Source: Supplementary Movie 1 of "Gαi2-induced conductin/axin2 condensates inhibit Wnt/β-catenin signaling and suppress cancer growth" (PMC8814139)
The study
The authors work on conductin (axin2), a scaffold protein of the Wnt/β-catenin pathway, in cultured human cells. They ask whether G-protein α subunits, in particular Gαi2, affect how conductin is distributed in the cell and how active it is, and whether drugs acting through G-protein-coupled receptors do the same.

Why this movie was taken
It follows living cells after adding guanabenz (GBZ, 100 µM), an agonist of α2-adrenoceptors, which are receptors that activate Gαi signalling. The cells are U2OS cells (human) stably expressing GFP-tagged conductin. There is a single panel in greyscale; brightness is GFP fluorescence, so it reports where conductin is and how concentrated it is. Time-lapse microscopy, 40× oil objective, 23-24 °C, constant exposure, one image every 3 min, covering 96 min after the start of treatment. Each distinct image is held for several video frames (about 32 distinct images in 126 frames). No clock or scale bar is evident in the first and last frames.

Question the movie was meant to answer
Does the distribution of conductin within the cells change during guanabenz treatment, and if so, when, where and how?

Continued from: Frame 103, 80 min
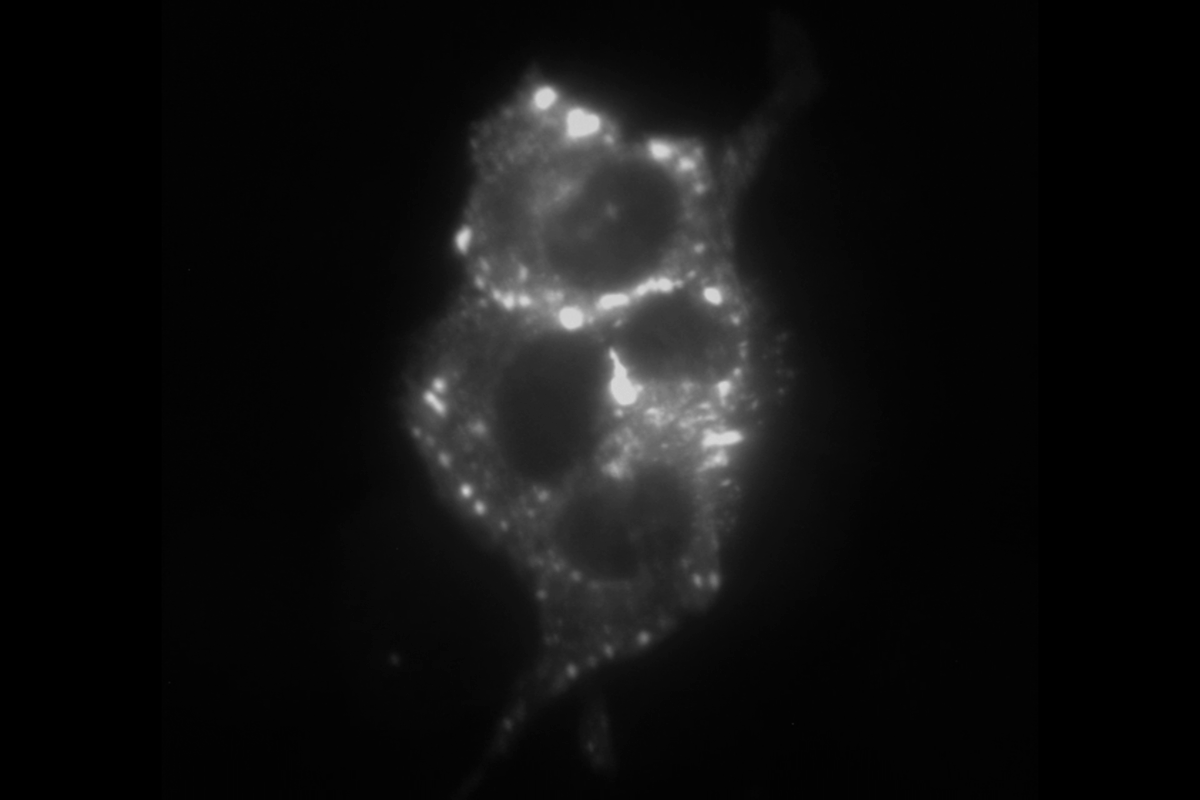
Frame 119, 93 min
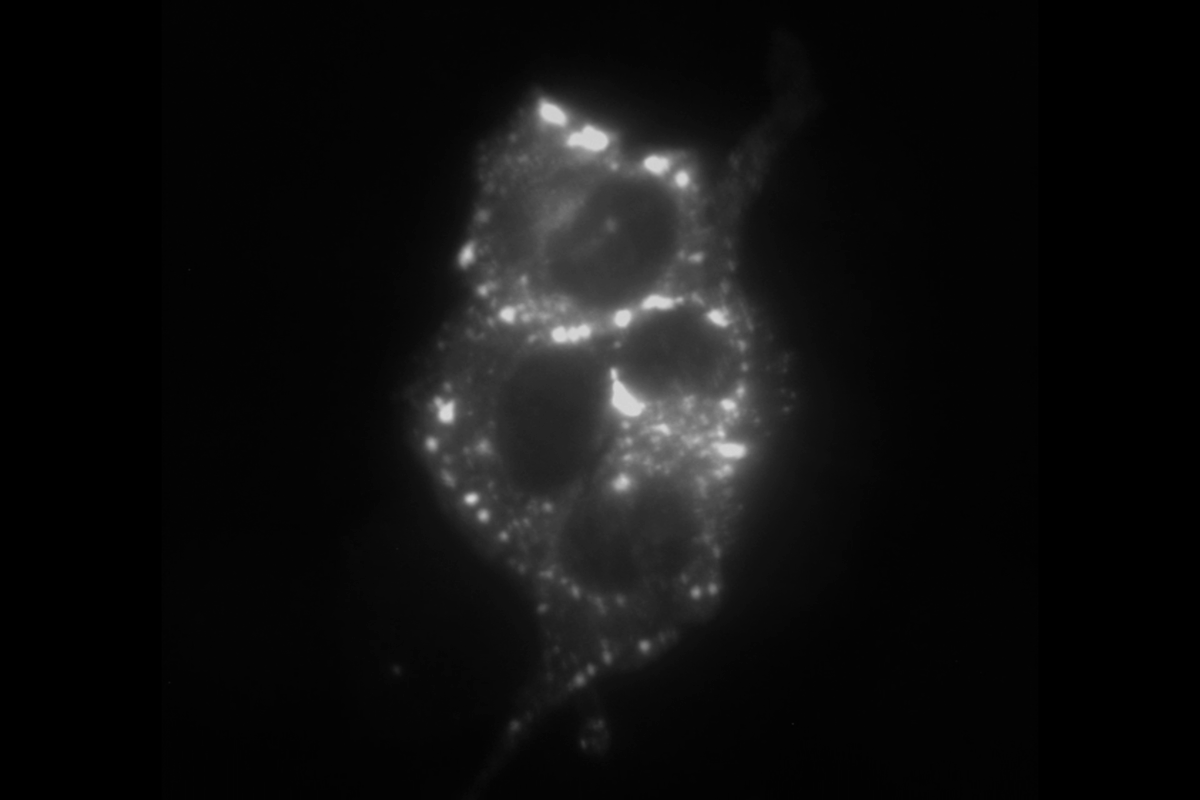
Conductin assemblies now rearrange in different ways: some fuse and round up, while others change shape and stay lobed. In the left cell, the short rod formed from two GFP-conductin spots contracts by 83-84 min into one rounder body holding about as much signal as both spots together. That is the clearest sign so far of real coalescence, completed within about 3 min. A third spot just beside it stays separate, stretches out at 86-87 min, and has mostly joined the larger body by 89-90 min, making a clump that is still irregular at 93 min.

By contrast, the compact body at the junction between the upper and left cells elongates by 84-87 min and becomes a row of three touching lobes by 93 min, without clearly growing. The upper margin's merged body stays together but keeps changing its lobes, so it may be a cluster without full fusion. Such differences fit assemblies that range from fluid to loosely linked polymer clusters, probably pulled about by cytoplasmic movement, although rotation or overlap in depth could contribute.

Condensation also continues: streaky conductin below the central nucleus resolves into separate puncta by 90-93 min, and an irregular patch beside the lower cell's nucleus becomes a compact spot. Conductin has thus gone from mostly diffuse to punctate in all four cells, with no sign of reversal, but guanabenz's causal role still needs untreated controls.

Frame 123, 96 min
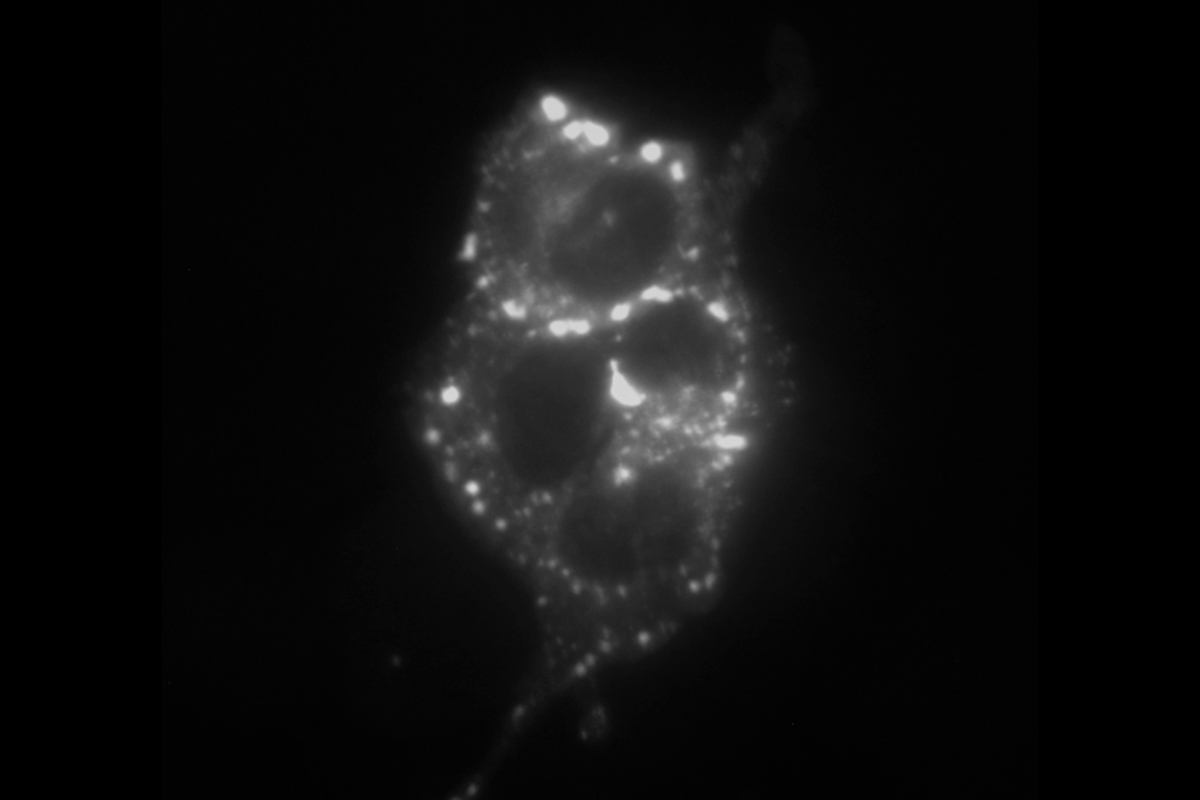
Conductin assemblies keep remodelling at the end of the movie, and some become more compact. The left cell's irregular clump, into which three spots have gathered since 77 min, becomes one round GFP-conductin spot, its second rounding after a joining step. A lobed body on the upper cell's margin also rounds up. Some assemblies can therefore probably relax or fuse within about 3 min, although rotation or a focus change could also make them look round. From other work, axin condensates are dynamic and formed by phase separation (PMC10652037), which would fit. Others remain lobed: the upper margin's joined body shows two clearer lobes, and the row at the junction keeps its length while its lobes become less distinct. The central cell's teardrop keeps its tail, so the material may differ in stiffness or be held by neighbouring structures.

Over 96 min, conductin goes from mostly diffuse to punctate, first in the central cell, then the upper, then the dim lower cell and finally the left, without reversal. That fits increased polymerization during guanabenz treatment, but neither Gαi dependence nor β-catenin degradation is shown here.

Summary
Conductin is a scaffold that brings β-catenin together with the kinases that mark it for destruction. From other work, axin-family scaffolds act best as DIX-linked polymers, seen as puncta, but conductin usually stays diffuse because a sequence in its RGS domain prevents condensates (PMC10652037). At 0 min these U2OS cells hold GFP-conductin mainly diffuse in the cytoplasm, with little in the nuclei. In the central cell, faint dots appear by about 5 min and clear puncta by 17 min; by about 30 min much of its bright cytoplasm has broken into larger bodies. The upper cell turns granular from about 28-30 min and forms compact bodies by 49-68 min. The dim lower cell shows discrete dots from about 46-55 min, and the left cell clear puncta only by 65-68 min. In the left cell the puncta become brighter than the earlier cytoplasm, so conductin is truly concentrated there. Dimming between puncta is weaker evidence of recruitment: the whole field loses about 40% of its signal, and the left cell dims that much before it forms clear puncta. From about 71 min assemblies join; some then round up and others stay lobed. At 96 min conductin is punctate in all four cells, while fine puncta remain among the large bodies.

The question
Yes: conductin's distribution changes during guanabenz treatment, from mostly diffuse to punctate. The change begins within about 5-17 min in the central cell, reaches the upper cell at about 30-55 min, the lower cell at about 46-55 min and the left cell at about 61-68 min, and does not reverse. Puncta form in the cytoplasm, and the largest lie along cell margins, at cell contacts and beside nuclei. The frames at 0, 17, 55, 68 and 96 min show this. The movie answers when, where and how the visible pattern changes clearly, but cause and mechanism only partly: without untreated cells, imaging or temperature effects remain possible, and Gαi activation, DIX dependence and β-catenin degradation are not shown.

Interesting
First, the cells respond at very different times. The two brightest go first, but the dimmest, the lower cell, goes before the left cell, which began about twice as bright. Conductin level therefore cannot be the only pacemaker; receptor number or cell thickness could matter too. The order is clear, the cause uncertain with four cells. Onset could be compared with initial GFP intensity and receptor level across many cells.

Second, large assemblies collect at the periphery and cell contacts, and some stay there for tens of minutes. They may be held by the cortex, membrane or cytoskeleton, or reflect where conductin was already abundant. I am moderately sure of the location, less of tethering, because widefield images lack depth. Confocal imaging with membrane and actin markers, plus cytoskeletal drugs, would test it.

Third, in the left cell two spots join into a rod that rounds up within about 3 min and keeps their combined signal, as coalescing droplets would, while bodies in the upper and central cells stay lobed or keep a tail. This could mean assemblies of different stiffness, or tethering of the large ones. I am moderately sure of the left-cell fusion, less of the difference, because overlap in depth, focus or saturation could mimic it. Photobleaching recovery and fast three-dimensional imaging, including a DIX mutant, could measure exchange and fusion.

